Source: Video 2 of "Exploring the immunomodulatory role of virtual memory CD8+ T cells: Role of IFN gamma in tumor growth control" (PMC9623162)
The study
The authors inject mice with cDNA encoding the cytokines IL-12 and IL-18, so that these are made systemically, and examine CD8+ T cells in lymphoid organs and tumors.

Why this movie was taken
It shows the cytokine-treated condition; a companion movie shows a control (empty vector cDNA). OT-I mice, whose CD8+ T cells mostly carry a receptor for ovalbumin, bore KPC pancreatic ductal adenocarcinoma tumors that lack ovalbumin. Seven days after cDNA injection, live 200 µm tumor slices were stained with antibodies and imaged at 37°C by confocal microscopy. Red: CD8 (T cells); blue: EpCAM (tumor cells); green: gp38 (stroma). Z-stacks were compressed into single images, taken every 30 s; the label states 20 min. No scale bar or clock is seen in the frames checked. The first frame has all three colours and the last only red, so the file may replay the same sequence in different channels; this is unsure.

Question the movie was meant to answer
Where are the CD8+ T cells relative to tumor cells and stroma, and how do they move, if at all, after this treatment?

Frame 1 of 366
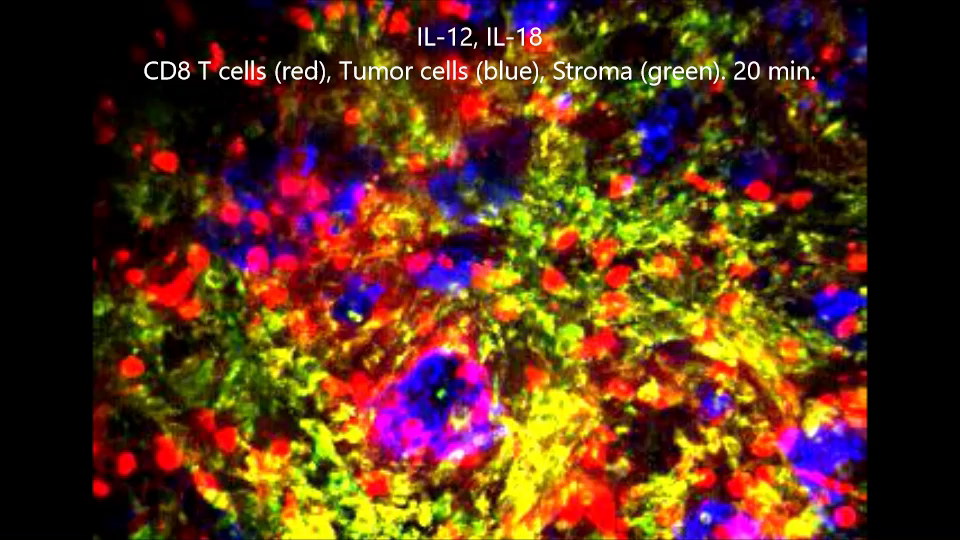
This pancreatic tumor is built from islands of EpCAM-positive carcinoma cells set in a much larger bed of gp38 (podoplanin)-positive stroma, probably mostly cancer-associated fibroblasts. In many carcinomas, such stroma and its matrix guide T cells along fibers and keep them away from tumor cells. Most CD8+ T cells here carry a receptor for ovalbumin, which the tumor lacks, so antigen recognition should do little to draw or hold them. IL-12 and IL-18 can activate memory-like CD8+ T cells without antigen, including virtual memory cells; the movie asks whether, after a week of these cytokines, such bystanders reach the tumor cells and move among them.

At the start the tumor is already heavily infiltrated. Many compact, round to oval CD8+ cells lie scattered through the gp38 mesh, and others coincide with EpCAM islands, including a clustered group in one nest and several around the rim of a large, gland-like nest. Because depth is compressed, some of these may lie above or below the tumor cells rather than among them. Diffuse CD8-channel signal along the stroma is probably background or bleed-through, so only discrete bodies count as T cells. CD8 staining cannot identify virtual memory cells, and one frame cannot show motility.

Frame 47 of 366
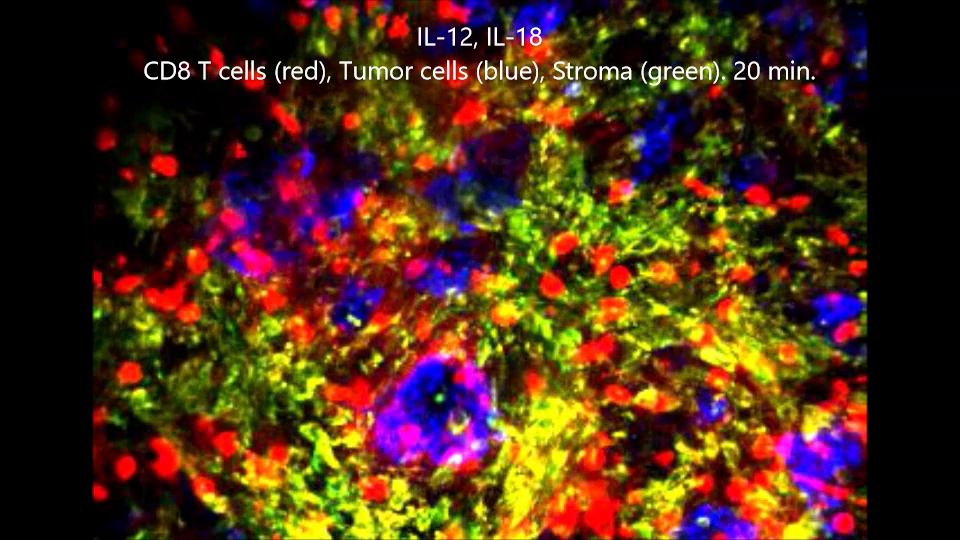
The CD8+ T cells are alive and crawling, but unevenly, and the clearest movers cross nest borders in both directions. One cell from the upper part of the cluster-bearing EpCAM-positive nest travels to the nest edge, overlaps a tumor cell there, then stretches out and leaves, ending as an elongated body about four cell diameters from where it began. A neighbor moves the opposite way and comes up against a T cell at the lower rim, leaving the cluster thinner. At another nest, by the edge of the field, a CD8+ body in the stroma slides to the border, meets a T cell there and apparently continues over the EpCAM-positive cells, about three diameters in all. Such stretching during displacement fits actin-driven amoeboid migration, and it suggests that the tumor nests neither hold these T cells firmly, as expected without ovalbumin, nor fully exclude them, though depth compression leaves open passage above or below.

Many T cells in the gp38 stroma, by contrast, barely shift. Dense matrix or adhesion may hold them, but the movie cannot tell which. The nests and stroma slide together by only about a quarter of a cell diameter, so the longer T cell journeys are not slice drift. Whether IL-12 and IL-18 caused this motility needs the control movie.

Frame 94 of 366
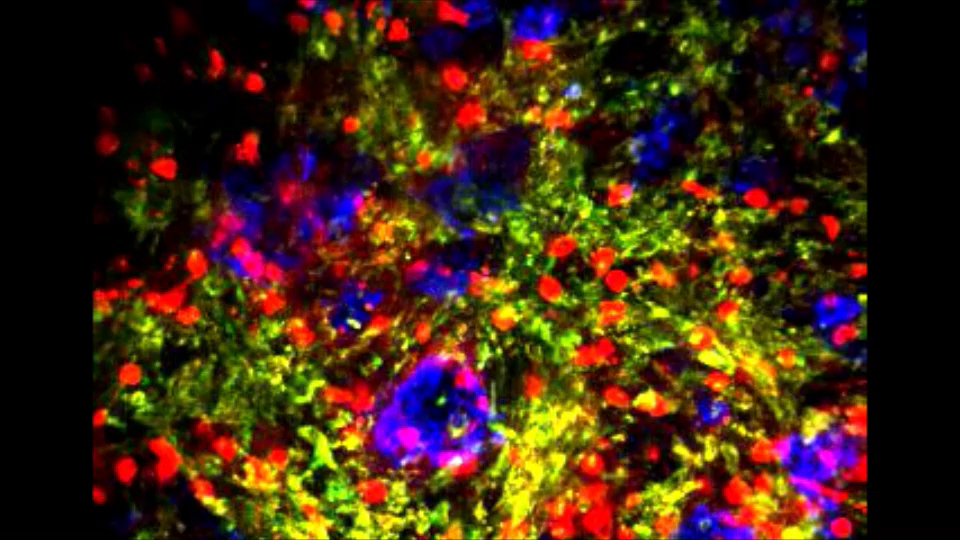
The T cell that had left the cluster-bearing nest is still migrating, but it turns rather than heading away into the tissue. It bends into an arc, swings along the outside of the nest and runs up against a smaller CD8+ body there. Its advance then slows, and it shortens into a compact, irregular shape, after about two cell diameters in all. Bending, stretching and then rounding up fit an amoeboid cell that repolarizes and pauses, perhaps because of the contact. Depth compression cannot show whether the two bodies truly touch.

Within the nest, a broad CD8+ body at the lower rim resolves into two T cells as one shifts outward by about a diameter, then slips back. At the nest by the edge of the field, the T cell that had come in from the stroma settles over the EpCAM-positive cells as a compact body, while another draws out along that nest's border and moves off to join T cells in the adjacent stroma. At the far side of the field, one T cell rounds up, then lengthens and bends. Most T cells embedded in the gp38 stroma again only jostle in place. Motility thus remains confined to a minority of cells, some nearing tumor cells and others leaving, with no evident collective movement toward them.

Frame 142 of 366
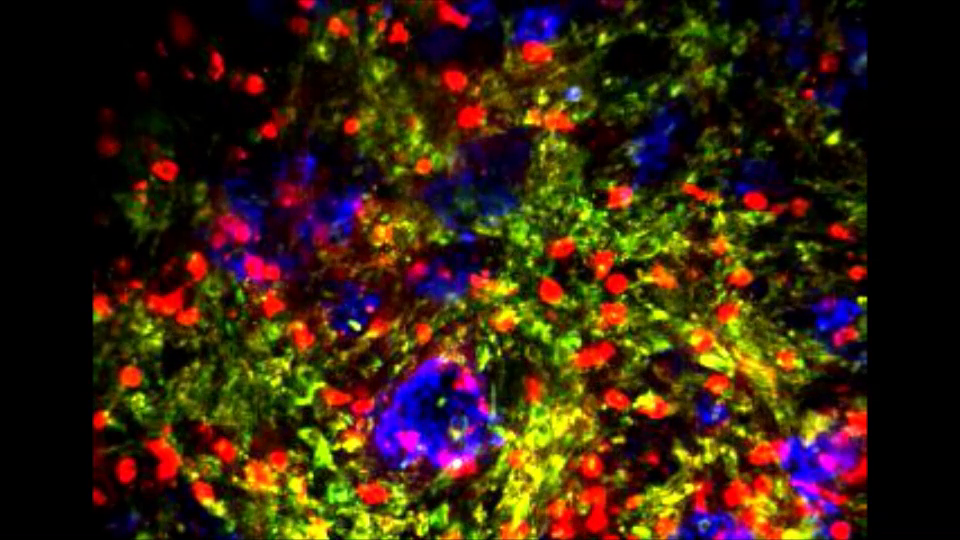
The T cell that had stalled outside the cluster-bearing nest pauses, then moves again, so its slowdown was temporary rather than a lasting arrest. For much of the interval it stays beside the nest but draws out from an irregular shape into an elongated one. Late on, it advances by just over a cell diameter away from the nest and ends compact. A small, dim CD8+ body stays behind, either its earlier neighbour or a shed fragment. Elongating before advancing fits a cell that rebuilds actin-driven polarity, and leaving suggests that any contact there was brief.

Within the nest, one CD8+ body appears to shift from the lower rim back over the EpCAM-positive cells, so traffic is not purely outward. Beside the gland-like nest, two abutting T cells separate, and the elongated cell at the far side of the field turns crosswise. Most T cells in the gp38 stroma still hold position. This stop-and-go, undirected movement resembles local searching without antigen, though the movie does not test antigen recognition.

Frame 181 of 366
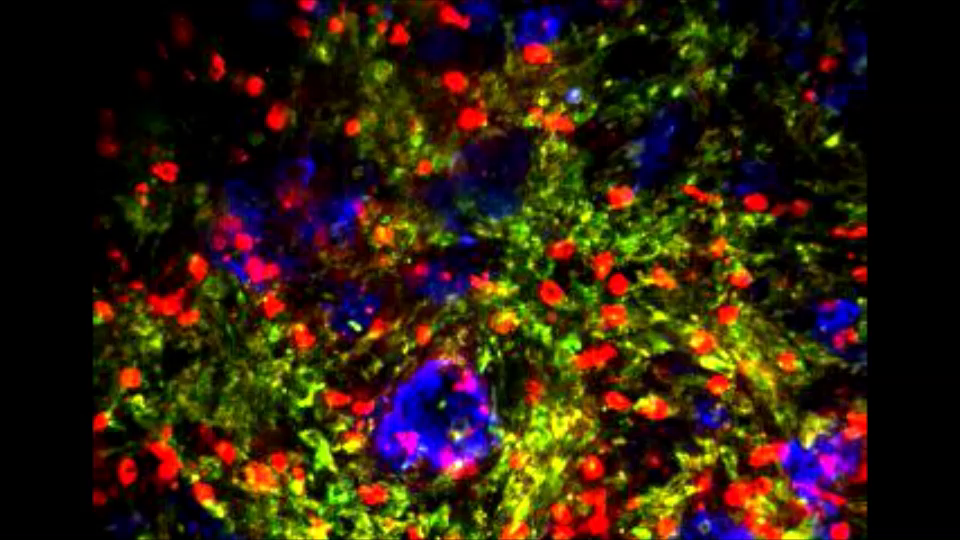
The T cell that left the cluster-bearing nest apparently keeps going early in this interval, then stops again. It advances about one cell diameter farther into the EpCAM-poor tissue and draws out from a compact body into an oval along its path. For most of the remaining time it holds that place and shape. It pauses without an obvious CD8+ neighbour, so contact with another T cell is not needed for stopping. Adhesion, matrix or a spontaneous loss of traction could explain it, but the movie shows none of these.

Over the nest itself, a broad CD8+ body late on resolves into a dimmer part and a compact body lying closer to the lower T cells. This probably reflects two overlapping cells coming apart, though one cell changing shape or depth is possible. The T cell at the far side of the field lengthens strikingly without clearly relocating. T cells in the gp38 stroma and around the gland-like nest otherwise hold position, so sustained crawling remains rare.

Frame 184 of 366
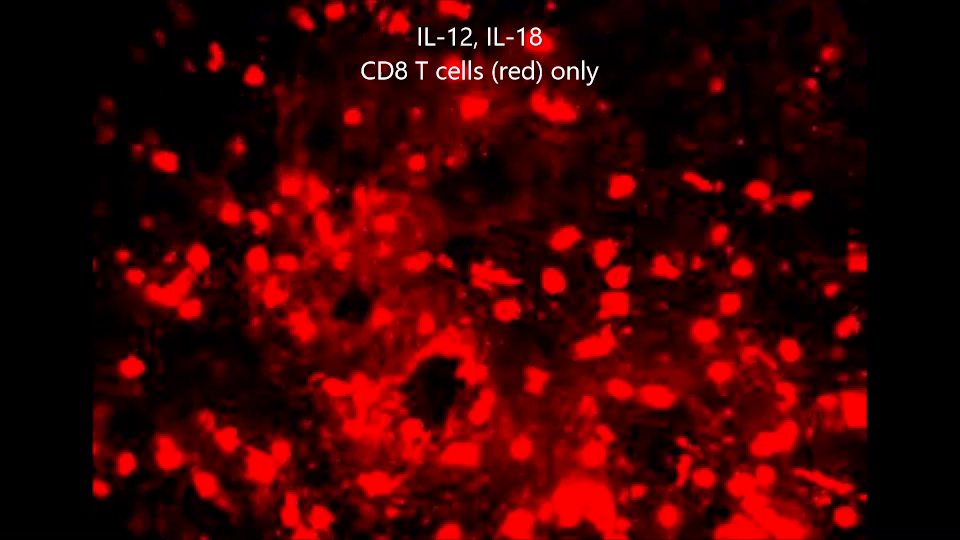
The T cells have not suddenly multiplied or surged into the tumor: the movie has switched to the CD8 channel alone, shown more strongly. The switch comes at the halfway point, so this is probably a replay of the same sequence. Differences in T cell position from the last merged frame therefore cannot be read as migration over these three frames.

Without the EpCAM and gp38 signals, many compact, discrete CD8+ T cells stand out through the stroma, and several hug the rim of the gland-like nest. The middle of that nest is nearly empty of CD8 signal, apparently including some of its EpCAM-positive epithelium, so T cells do not fill it evenly. The textured haze and the continuous band along the nest's edge may mix overlapping T cells with background, and should not be counted as extra infiltration. Contact with tumor cells or stroma can now only be inferred from the earlier merged frames.

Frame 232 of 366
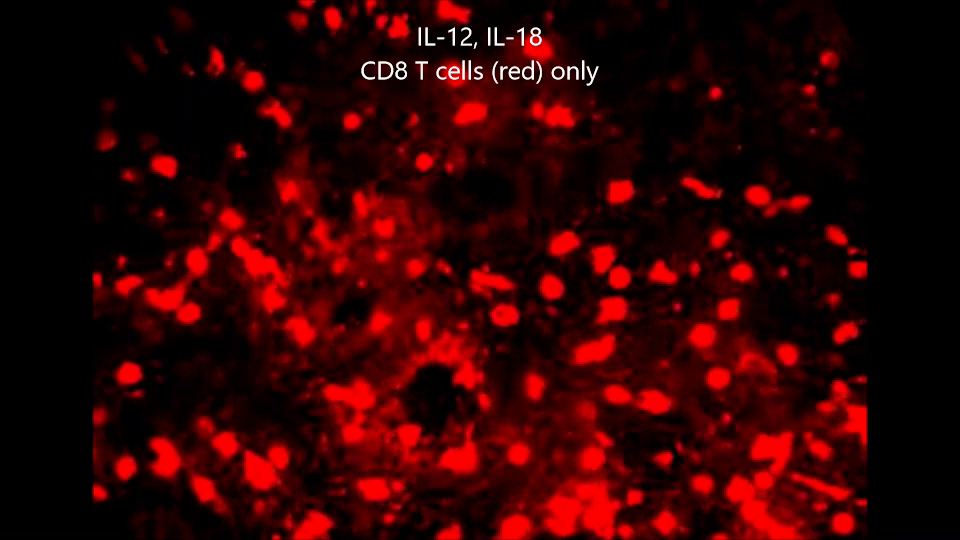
The T cells repeat the traffic described at the start of the merged movie, which strengthens the case that this is a replay rather than new migration. One CD8+ cell again leaves the top of the clustered group, stretches out and ends about four cell diameters away. If each half spans the labelled 20 minutes, that took about five minutes; if its 61 distinct images are 30 s apart, nearer eight. Either is a plausible pace for amoeboid crawling. Meanwhile, neighbouring T cells converge at the side of the group, merge in projection, then draw out into a chain; whether they adhere or just overlap is unclear.

The CD8-only view adds a T cell beside the gland-like nest that elongates and slides along its rim to abut another below. The rim probably offers a path of least resistance. The body that crosses from stroma to the nest by the field edge also repeats its route, merging in projection with a T cell at the border before a compact body separates beyond it. The same cell probably continues, but an exchange of places with the border cell cannot be excluded. Most T cells in the stroma still hold position. The diffuse haze fades throughout, probably from bleaching or focus change, so it does not indicate T cell loss.

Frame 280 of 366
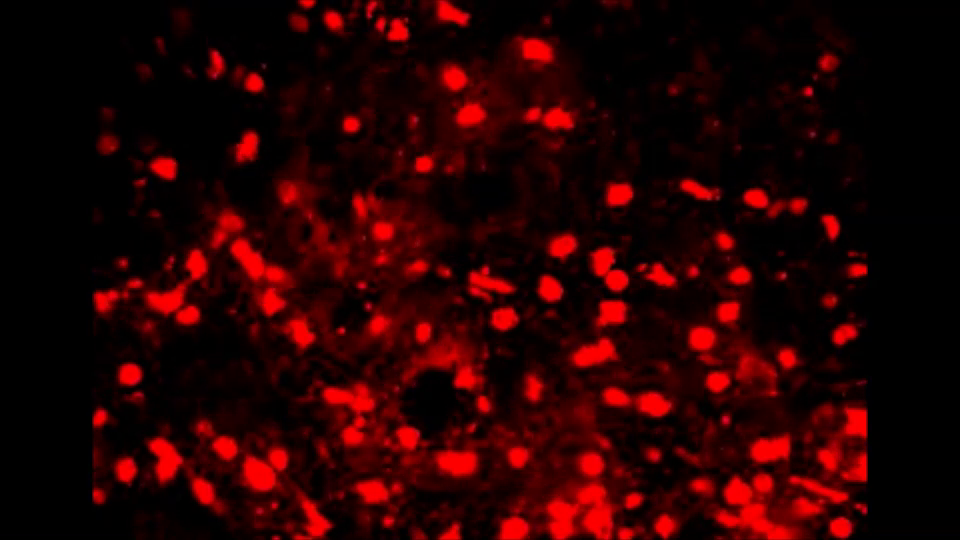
The T cell that left the cluster-bearing nest again bends into an arc, swings about two cell diameters along the outside and meets a smaller CD8+ body. Most of this travel falls in the first half of the interval, roughly three to four minutes; it then shortens and stalls. This repeats its earlier route, so the replay now looks nearly certain.

The CD8-only view adds detail in the chain beside the group. One T cell separates, moves about one diameter to abut a lower cell, then slips back, while the others barely shift. This suggests brief, reversible contact and local probing rather than stable adhesion, although overlap in depth could mimic contact. At the nest by the field edge, an elongated T cell slides off the border and merges in projection with a round T cell in the stroma, while the body lying within the nest outline stays compact and nearly still. Arrival and departure at the same nest argue against a shared pull toward tumor cells. Near the bottom of the field, another T cell lengthens toward a thin strand, possibly a trailing process.

Most other T cells stay put. The two near the top are merely uncovered as the caption disappears, not newly arrived.

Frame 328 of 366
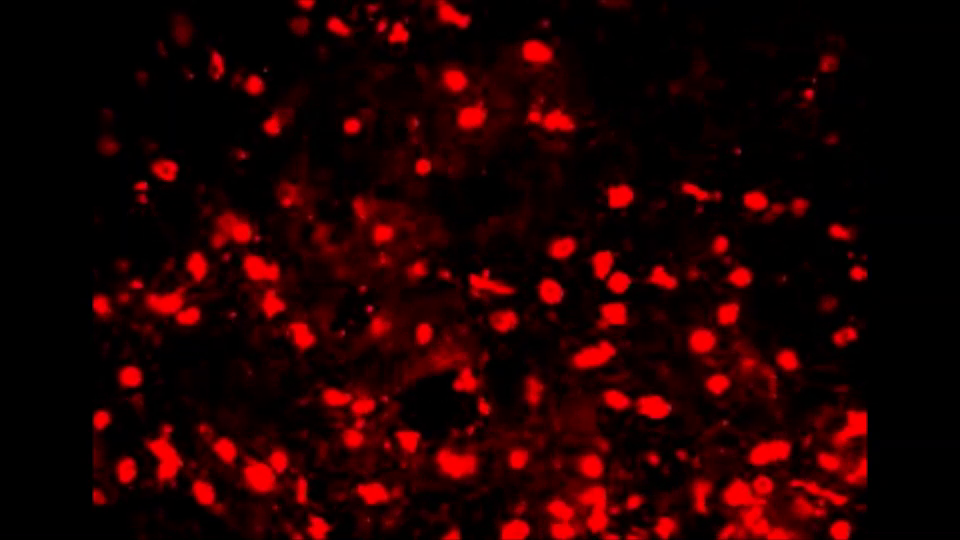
The T cell that stalled outside the cluster-bearing nest restarts, repeating its route from the merged view. It changes shape in place for about half the interval, then advances by one to one and a half cell diameters in roughly two to three minutes. A small, dim CD8+ body remains behind, still either a neighbour or a shed piece.

In the chain beside the group, the uppermost T cell pinches away early, travels about one diameter to a dimmer CD8+ body, overlaps it and stays. The two cells it leaves draw together. One mover thus settles as the other starts, which suggests that each T cell switches its motility independently rather than following a shared cue. Near the bottom, the strand shortens into a body separate from its compact neighbour; a second cell now seems as likely as a trailing process.

Most T cells hold position. A few now appear as rings, consistent with CD8 on the cell surface, although fading or focus change probably helps reveal this.

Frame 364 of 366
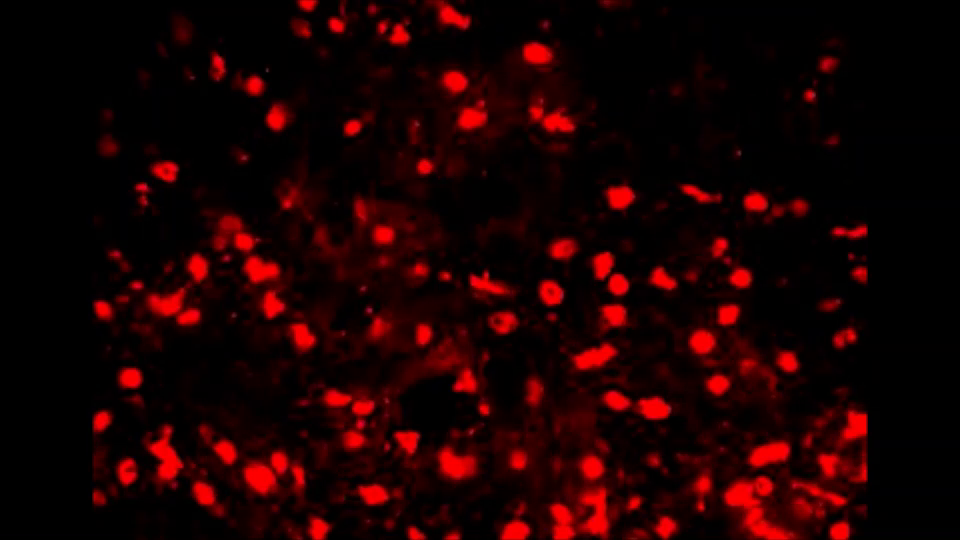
The T cell that left the cluster-bearing nest makes one more short advance, then pauses again. It shifts about half a cell diameter farther from the nest while drawing into an oval, within one to two minutes, then holds for the remaining three to five. This matches the merged ending, so it is probably the same event.

Back at the nest, the T cell that had settled over a dimmer CD8+ body slowly slides partly off it, toward the T cells below. Because the CD8-only view showed it arriving, this favors two overlapping cells over one cell changing shape, and makes their association temporary. Near the bottom of the field, the thin body that had come away from its compact neighbor keeps moving off by over half a diameter and shortens, ending beside another T cell, which favors a separate crawling cell over a trailing process. The T cell at the far side again stretches late, with little relocation.

Most other T cells stay put, though several show a ring of CD8. Infiltration is thus wide, but crawling is sparse, intermittent and without a common direction. T cells crawl in the companion control as well, so motility alone cannot be credited to the cytokines.

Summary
This KPC tumor consists of EpCAM-positive carcinoma nests in gp38-positive stroma, with CD8+ T cells scattered throughout. The CD8-only second half replays the first. Each half holds 61 distinct images, spanning 20 minutes by the label or 30 by the stated 30 s interval, so times are approximate.

T cells were already widespread at the start. In the first quarter of the recording, one left the cluster-bearing nest, overlapping a tumor cell and stretching out over about four cell diameters. By halfway it had curved along the outside and stalled beside a smaller CD8+ body. It changed shape in place, advanced again by about three quarters, then made a further short advance and paused until the end. This stop-and-go movement fits amoeboid crawling with repeated repolarization. Also in the first quarter, a CD8+ body moved about three diameters from stroma to the border of a nest by the field edge, apparently passed over its EpCAM-positive cells and stayed there, while another later slid off that border. Other T cells met and separated, or slid along the gland-like nest's rim. Most held position relative to nests and stroma, which drifted together by about half a cell diameter. All signals faded together, which probably reflects bleaching, not T cell loss.

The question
The movie answers this partly. Most discrete CD8+ T cells lie outside the EpCAM outlines, mainly in gp38 stroma. Roughly one in ten to one in five overlaps an outline, similar to or somewhat above the tumor's 9–12% share of the area, so the projection shows no strong overall exclusion. The gland-like nest's center nevertheless stays largely empty of T cells (184, 280, 364). A minority crawl intermittently: around the cluster-bearing nest (1–47, 94–142, repeated in 184–232 and 280–328), at the edge nest (1–94, repeated in 184–277) and on the gland-like rim (184–232). One apparently moved onto a nest, but I saw no collective movement toward tumor cells.

The companion control gives no support for a cytokine-driven rise in motility. Over the first half of the recording, about 14% of followed CD8+ bodies there moved more than 21 pixels, one T cell diameter in the treated movie, against about 4% here, and some traveled over five diameters. At the start the control had fewer T cells over EpCAM (4–6%, with tumor covering 5–9%), but these are single fields, and the control drifts differently and fades faster. Neither lower motility nor better tumor access can be assigned to the treatment. Compressed depth leaves true tumor contact unproven, and CD8 staining cannot identify virtual memory cells.

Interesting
First, neighboring T cells start and stop at different times, and the wanderer once paused without an obvious CD8+ neighbor. Motility may switch within each cell, or local matrix may vary. In human ovarian carcinoma slices, tight collagen spacing is linked to back-and-forth T cell crawling with pauses [PMC4600956]. The asynchrony here is fairly clear, its cause is not. Three-dimensional tracking with collagen imaging, and integrin or chemokine-receptor blockade, could separate these.

Second, one CD8+ body seems to enter the edge nest and then settle, and another overlies the gland-like nest's epithelium throughout. They could be intraepithelial T cells retained by adhesion, or cells lying above or below the epithelium. The arrival is moderately clear, true entry uncertain. Unprojected stacks, CD103 staining and E-cadherin blockade would test this.

Third, T cells meet, overlap and separate near the cluster-bearing nest. Brief contacts might exchange signals, or merely reflect crowding or overlap in depth. Separation is clear, contact uncertain. High-resolution 3D imaging with LFA-1 blockade and a calcium reporter could test contact and signaling.

